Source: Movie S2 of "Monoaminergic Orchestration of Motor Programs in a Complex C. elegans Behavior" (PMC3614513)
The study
The authors examine how the monoamine tyramine and its receptors act on the motor circuits the nematode Caenorhabditis elegans uses in its touch-evoked escape response. As part of this they kill chosen classes of GABAergic motor neurons with a laser. The worm crawls on its side by alternating ventral and dorsal bends; the 13 VD neurons synapse onto ventral body wall muscles and the 6 DD neurons onto dorsal ones.

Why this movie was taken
It shows one freely crawling animal whose VD neurons were ablated; a companion movie shows a DD-ablated animal. VD cells were identified with a Pser-2::GFP marker and ablated at the L3–L4 larval stage; the animals were assayed as young adults after 1 to 3 days of recovery. Single panel, greyscale transmitted-light view, no fluorescence shown. An on-screen arrow marks the animal's ventral side early on. Recordings were made at 7.5 frames per second; the label says playback is 25x. No clock or scale bar is visible in the frames supplied.

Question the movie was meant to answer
How does an animal without VD neurons move, and what path does it take?

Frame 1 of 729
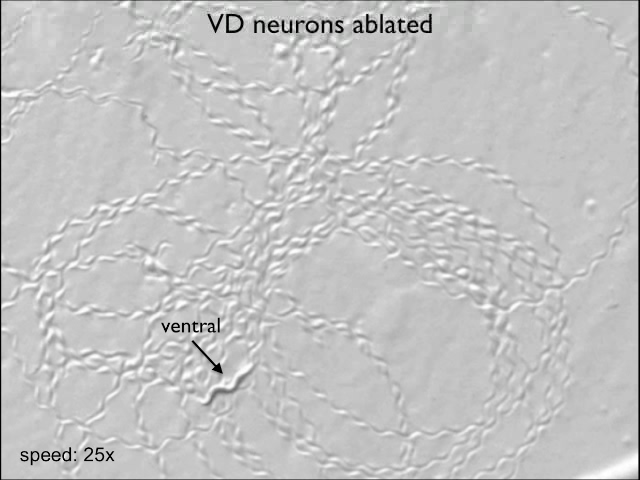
The system is a motor circuit in which excitation on one side of the body is paired with inhibition on the other. In C. elegans, cholinergic motor neurons contract the dorsal or ventral body wall muscles and also drive GABAergic D neurons that relax the opposite side. VD neurons normally receive input from dorsal cholinergic neurons and release GABA onto ventral muscle as dorsal muscle shortens; DD neurons do the reverse. Bends passed along the body push against the agar and produce thrust. With the VD cells killed, ventral muscle should lose this relaxing input while dorsal inhibition remains, so the prediction is a ventral bias that curves the path toward the belly. The marker suggests why this matters for escape: VD cells express the tyramine receptor SER-2, through which tyramine could lower ventral inhibition during a turn.

The young adult still holds several alternating bends, so loss of VD cells has not abolished the dorsoventral wave posture. One still frame cannot show its direction or speed. The agar already carries wavy grooves, many joined into broad arcs and overlapping loops. If this animal made them, which is likely but not shown, it has been circling; whether ventrally remains to be seen.

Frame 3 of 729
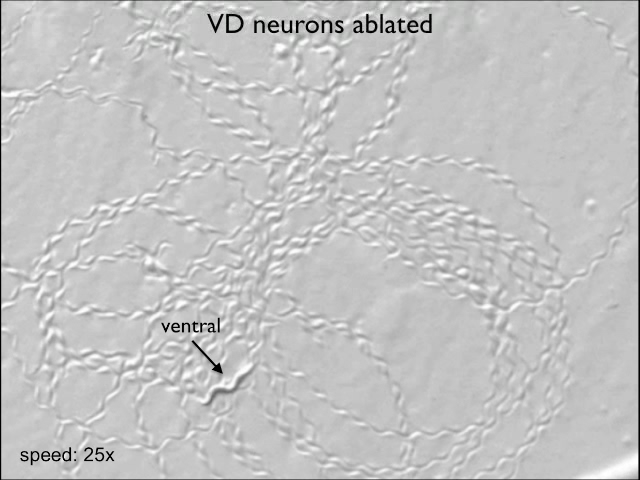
The worm shows no measurable movement here: its body keeps the same bends in the same place beside the ventral arrow, and the grooves around it are unchanged. That says almost nothing about the circuit. Two frames are too short to judge, because one recorded image can stay on screen that long even while an animal crawls. The still posture may be an opening image held so that the ventral side can be marked, a brief pause by the animal, or simply the same image shown again.

Neither lost propulsion nor a ventral bias can be inferred yet. The useful information is the body's orientation: the arrow points to the ventral side, on the flank facing the label. If ventral muscle really lacks its VD-driven relaxation, the path should curve toward that flank once the animal moves.

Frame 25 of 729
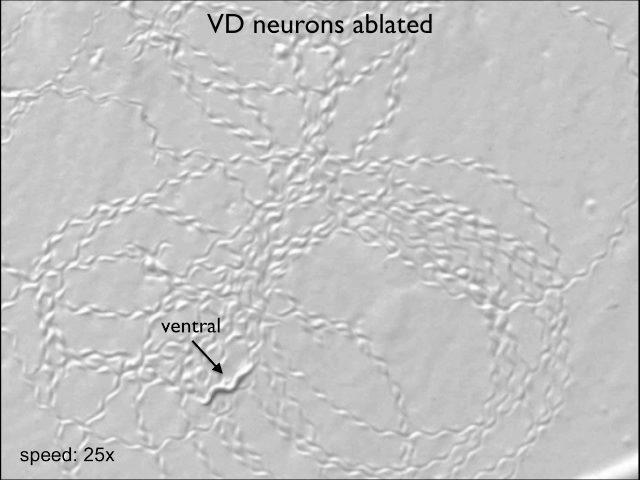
The worm again shows no change: every bend along its body is where it was, and neither its head nor its tail has shifted. If the 25x rate applied here, these 22 frames would span very roughly 15 to 20 seconds, depending on the playback frame rate. Even a C. elegans that has stopped crawling usually keeps making small head movements over that time, so complete stillness strengthens the earlier reading that the opening image is being held while the ventral side is marked.

The stillness is therefore not evidence of paralysis or of ventral muscle locked in contraction by the loss of VD inhibition. The body still alternates between dorsal and ventral bends, which also argues against a fixed ventral coil. How the remaining circuit drives movement, and whether it steers toward the belly, is still untested.

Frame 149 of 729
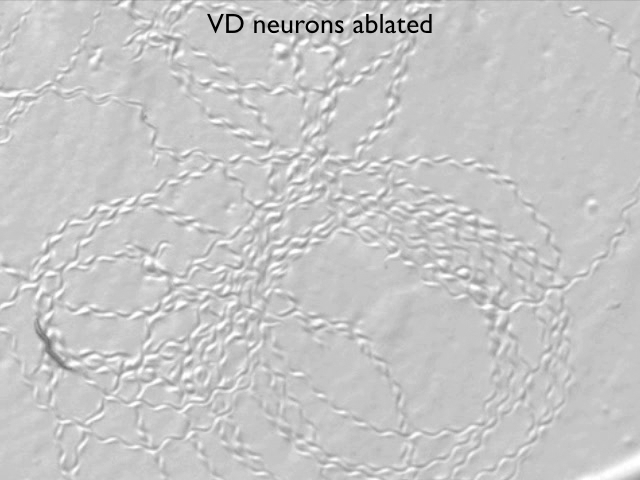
The VD-ablated worm is now crawling well and curving toward its belly. This supports the predicted ventral bias and rules out paralysis as the reason for the earlier stillness. Alternating bends still propel it, so the remaining cholinergic neurons and DD cells can keep the wave going without VD inhibition. A fresh groove leads from its opening position to its present one. Its heading swings steadily to the right as it follows the edge of an older loop, with the body gently concave toward the loop's inside. If it left its starting place head first along that groove, as seems likely, the marked ventral flank is on the inside of the turn.

Probably, ventral muscle relaxes less fully in each cycle while dorsal muscle is still inhibited by DD cells, so slightly unequal bends add up to a curved path. One arc is limited evidence, because worms also turn spontaneously and an existing groove can guide them; continued turning the same way would strengthen the case.

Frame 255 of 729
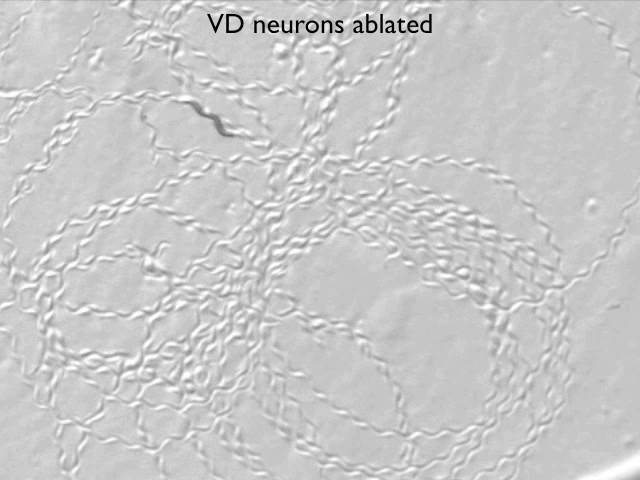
The worm keeps turning toward what is probably its ventral side, and it also makes one short spontaneous reversal. It has left the older loop, first outward and then round a broad new arc to the right, changing its heading by roughly half a turn. Much of this arc crosses agar that had no groove before, so track-following cannot explain it all. Partway round it slows, then backs up by a fraction of a body length, its tail folding into a hook and a fresh groove showing ahead of its head. It then resumes forward on a line slightly outside its own track, which leaves the groove doubled, before bending right again.

Dorsal and ventral bends persist through both phases, so the forward wave, and at least this brief backing, do not need VD cells. The reversal did not lead into an omega turn, and no touch is visible. Probably ventral muscle relaxes slightly too little without VD-derived GABA, and the small asymmetry accumulates over many forward cycles. The wide arc suggests a mild imbalance, although one animal without a control here cannot exclude an individual turning preference.

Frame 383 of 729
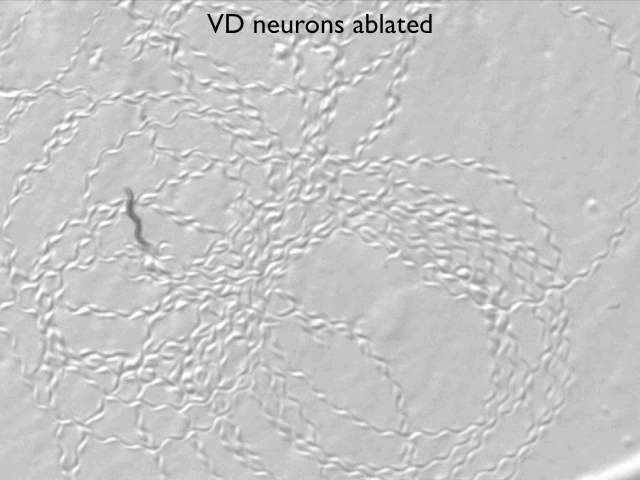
The VD-ablated worm keeps circling the same way, and the turning now looks persistent rather than like one spontaneous bend. A new groove arches inside the earlier arc, so the animal has probably completed a full rightward loop since the last note and begun another. It crawls back through the crowded centre, then swings its heading roughly a quarter turn to the right within a few body lengths, its nose crossing an older groove instead of following it. If it has stayed on the same side, its belly still faces inward.

Alternating bends still travel along the body, so losing VD cells seems to shift the wave's midline more than its rhythm. Probably, incomplete ventral relaxation adds a small curvature every cycle. The tighter nested path qualifies my earlier "mild imbalance": the bias varies, perhaps because intact head steering circuits add to it. No touch stimulus is visible, so this is not evidence about tyramine release.

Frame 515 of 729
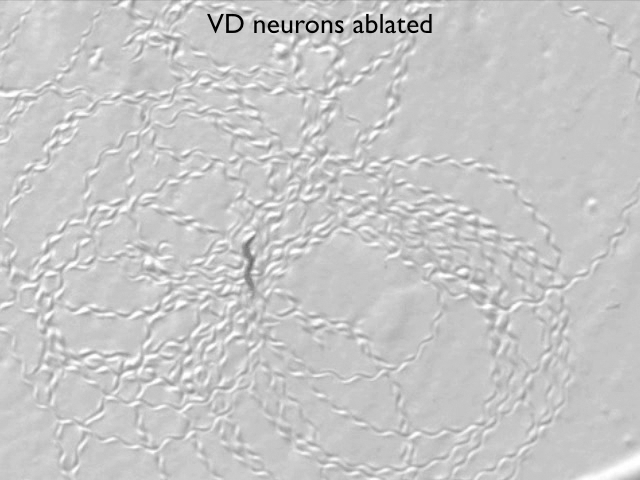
The VD-ablated worm has completed about one more full circle, again turning right, so the bias now looks persistent, but its strength is not constant. A fresh groove climbs from its last position and arches over the old tracks. The animal then cuts across the crowded tracks for about two body lengths with almost no net turn, which carries it away from its earlier loops, before a tight rightward curve in the loop-enclosed agar. That curve crosses previously unmarked ground, so it was steered by the worm and not by an old groove. The animal now heads much as it did a circle ago, its nose bending right once more. If it has stayed on the same side, its belly faces inward.

Alternating bends carry it at a nearly even pace, so the rhythm evidently does not require VD cells. Probably ventral muscle keeps some extra contraction while DD cells still relax dorsal muscle; head steering or the old grooves may have cancelled this during the straight run. The bias would fit the idea that tyramine, by inhibiting VD cells through SER-2, could favour ventral bending during escape, though no escape is shown here.

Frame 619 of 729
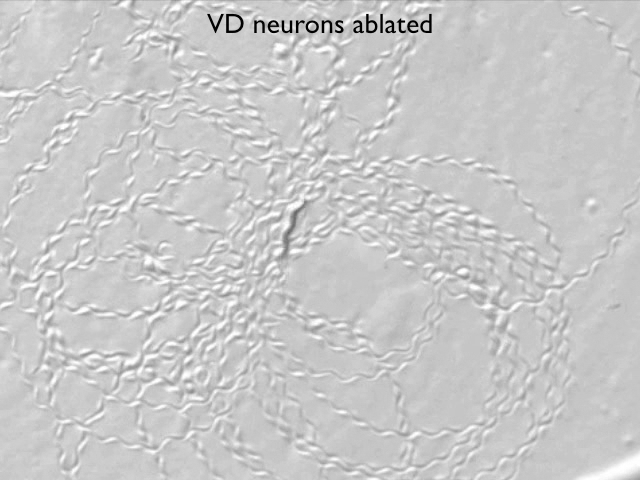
The VD-ablated worm has completed another rightward circle, this one nested closely inside the last. A second groove now runs just inside the previous lower curve. The animal leaves it, rounds the near side of the loop and heads back toward the crowded tracks at the loop's top, without pausing on the way. If it still lies on the same side, its belly faces the centre.

Two successive loops of similar size, only two to three body lengths across, suggest a fairly constant ventral offset added during each undulation. Occasional sharp turns would give a less regular path. The body holds alternating bends and never coils, so ventral muscle must still lengthen in each cycle; without VD-derived GABA, it probably relaxes when cholinergic drive falls, but less completely. Because the new track hugs the older one, groove guidance may be helping to make the loops so alike.

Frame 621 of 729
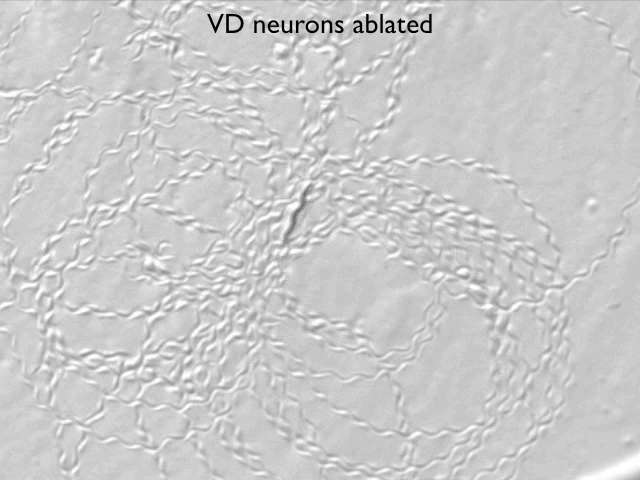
The VD-ablated worm is simply continuing forward, gaining roughly a quarter of a body length along the crowded tracks on the near side of the loop. This short interval contains a single fresh image of the animal, so the apparent jump followed by stillness comes from the playback and is not halting movement.

The body follows its nose with shallow bends, and its overall heading has barely changed. This fits a ventral bias that builds up over several undulations, since one small part of a cycle adds little net turn. The remaining cholinergic neurons and DD cells probably still keep the contraction wave strong enough for thrust, even if ventral muscle relaxes incompletely. The old grooves here may also be guiding the animal, so this step alone does not strengthen the case for ventral steering.

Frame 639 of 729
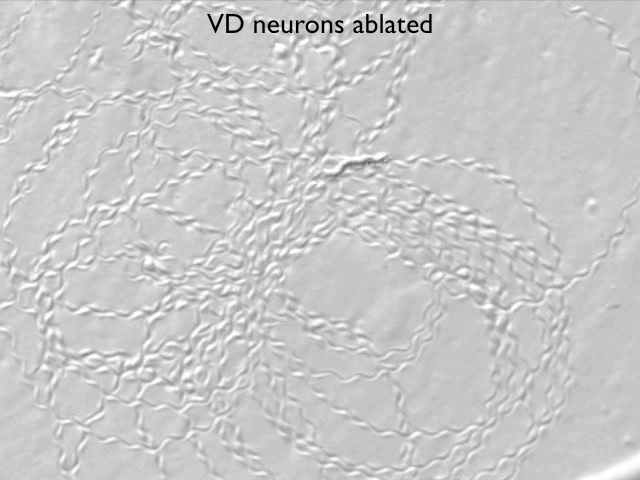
The VD-ablated worm has turned right by another 50 degrees or so while gaining about one and a half body lengths, close to the turning rate of its earlier loops. Partway through, its posture becomes one-sided: the head swings right while the rear half still points along the old heading, and the body forms a single long bend with its concave side, probably ventral, facing the loop's centre. That bend is no deeper than the ventral bends in most cycles. What is nearly missing is the dorsal counter-bend, which shrinks to a few degrees from a usual 30 or so. The rest of the body then follows round and alternating bends return.

The bias can therefore show as a weak dorsal bend as well as a strong ventral one. Probably the head circuits start the turn, while ventral muscle lacking VD-derived GABA resists the dorsal bend that should follow. The return of alternation shows that this muscle can still lengthen. The nose now lies on the outermost existing arc, so groove guidance may shape the next stretch, and the turn itself ran through crowded tracks that could have helped steer it.

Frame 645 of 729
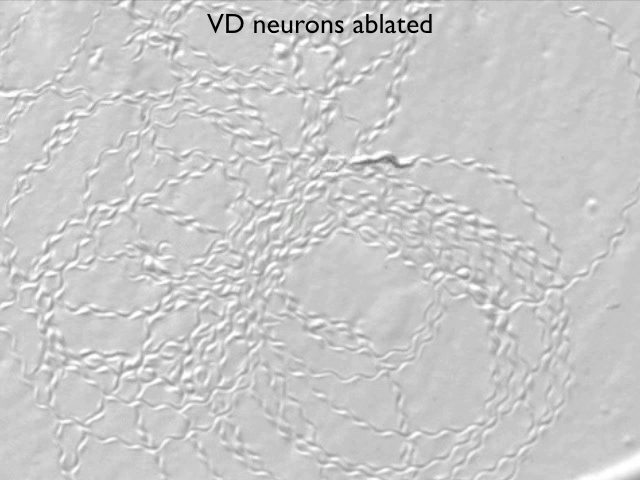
The VD-ablated worm is crawling along the outermost arc with its alternating bends restored, and adds a modest further rightward swing of its heading of about 15 degrees. Its head first dips toward the loop's interior, the probable ventral side, then lifts the opposite way while it gains roughly a third of a body length. The crest behind the head stays nearly fixed on the agar as the body slides through it, so the bend passes backward along the animal and produces thrust with little slip.

This alternation shows that the anterior ventral muscle still lengthens soon after bending, probably as cholinergic drive falls and dorsal muscle takes over. The head's dip and lift closely match the old groove, so this small turn says little about ventral bias. The advance comes in steps only because each image is held on screen briefly, so it is no sign of halting locomotion.

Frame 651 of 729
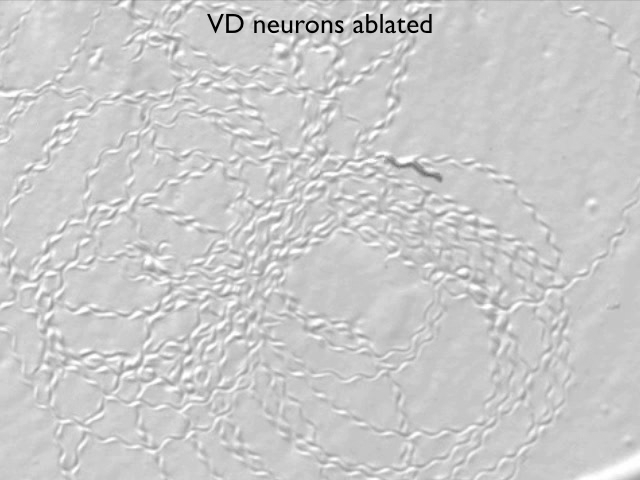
The VD-ablated worm now leaves the old groove and turns toward the loop's interior, its probable ventral side, so this steering comes from the animal and not the track. Its head dips inward first, onto smooth agar between the outer arc and the crowded inner tracks, while the rear half still lies on marked ground. The body then follows the nose's path, gaining about half a body length and swinging its heading some 15 to 20 degrees to the right.

This corrects my suggestion that the outermost groove might shape this stretch: it remained available ahead, yet the worm departed from it. Probably the head muscles and their motor neurons set the new direction, and the body wave carries it backward, with incomplete ventral relaxation favouring the inward side. Shallow alternating bends persist behind the head, so DD cells and cholinergic neurons still support a working wave. One departure could also be ordinary steering, but its direction matches the repeated loops.

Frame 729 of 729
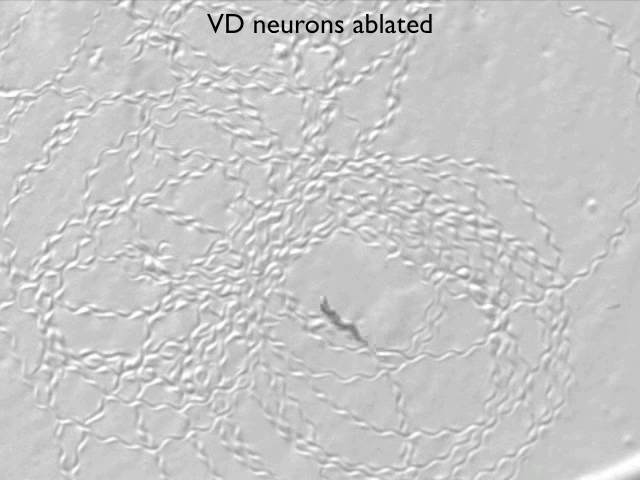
The VD-ablated worm has rounded another half circle to the right, so its steering bias lasts to the end of the movie, although it now crawls more slowly, at roughly 60 to 75 percent of its pace in the earlier loops. A fresh groove runs inside the outermost arc; the animal then bends sharply out of the crowded tracks on the far side and crosses the floor of the loop on a new line, which shows that it did not simply retrace its own tracks. It briefly joins an older lower groove, but its nose then bends inward again onto smooth agar and the body follows, turning roughly 45 degrees within about a body length. These two exits weaken groove guidance as the main cause of the circling.

Alternating bends still propel it, so DD and cholinergic neurons sustain the wave. Probably, ventral muscle without VD-derived GABA relaxes incompletely, so ventral bends outweigh the dorsal ones that follow. The cause of the slowing is not shown. The answer here is sustained forward crawling in repeated loops, with the belly inward if it never rolled over. Linking that bias to VD loss still needs intact and DD-ablated animals for comparison.

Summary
In *C. elegans*, cholinergic motor neurons contract the muscle on one side of the body while GABAergic D neurons relax the other. Killing the VD cells should remove inhibition from ventral muscle only, leaving DD cells to inhibit dorsal muscle. The opening image is held, with the ventral flank marked, until about frame 113, so that stillness is not paralysis. The worm then crawls forward with alternating bends and turns right, toward the marked ventral flank. By frame 149 it is rounding the left-hand loop. It cuts a broad new arc by 255, interrupted by one short reversal near 203–215, and closes further loops by 383 and 515. After a nearly straight run near 431–455 it lays two closely nested circles by 619. It leaves an old groove at 651 and is still turning the same way, but more slowly crawling, at 729, after about five full turns in all. Probably ventral muscle relaxes incompletely in each cycle, while remaining cholinergic drive and DD inhibition sustain the wave. In other work, dorsoventral alternation also survives impaired GABA transmission at slow undulation [PMC7986531].

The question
Clearly answered for this animal, only partly for the cause. It moves forward by undulation, and its path is a series of right-handed loops. Bends toward the inside of the loops are deeper than the opposite bends in about four postures out of five, typically about 45 against 30 degrees. New grooves on unmarked agar show it was not just following old tracks. The turn is ventral by the arrow in frame 1: the worm leaves the marked pose with the arrowed flank on the inside and crawls on in that direction apart from the one reversal. Its side is not marked again, so a later roll cannot be strictly excluded. The companion DD-ablated animal gives a useful contrast: it circles the other way relative to its belly, with the marked ventral flank outside and deeper dorsal bends. That fits side-specific loss of inhibition, but there is one animal of each kind and no intact one.

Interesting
First, the loops change size and place while their handedness stays fixed, and the move from one set to the other follows a run of about two body lengths with almost no net turn. A body bias may combine with variable head steering, or grooves may briefly hold the animal straight. I am fairly sure of the pattern but not of its cause. Curvature tracking in ablated and mock-ablated worms, with head motor neurons silenced, would test it.

Second, around frames 629–631 the body became one-sided because the dorsal counter-bend nearly vanished, not because the ventral bend was unusually deep. Similar postures recur occasionally. Uninhibited ventral muscle may resist the following dorsal bend. This is tentative. Calcium imaging of ventral and dorsal muscle could show whether ventral activity decays late or dorsal activity is weak.

Third, the worm sometimes circles close to its old grooves, yet leaves them inward near 651 and 729. Grooves may stabilise the loops without causing them. I am moderately confident. Comparing path curvature on fresh agar with curvature on deliberately grooved agar would separate the two.

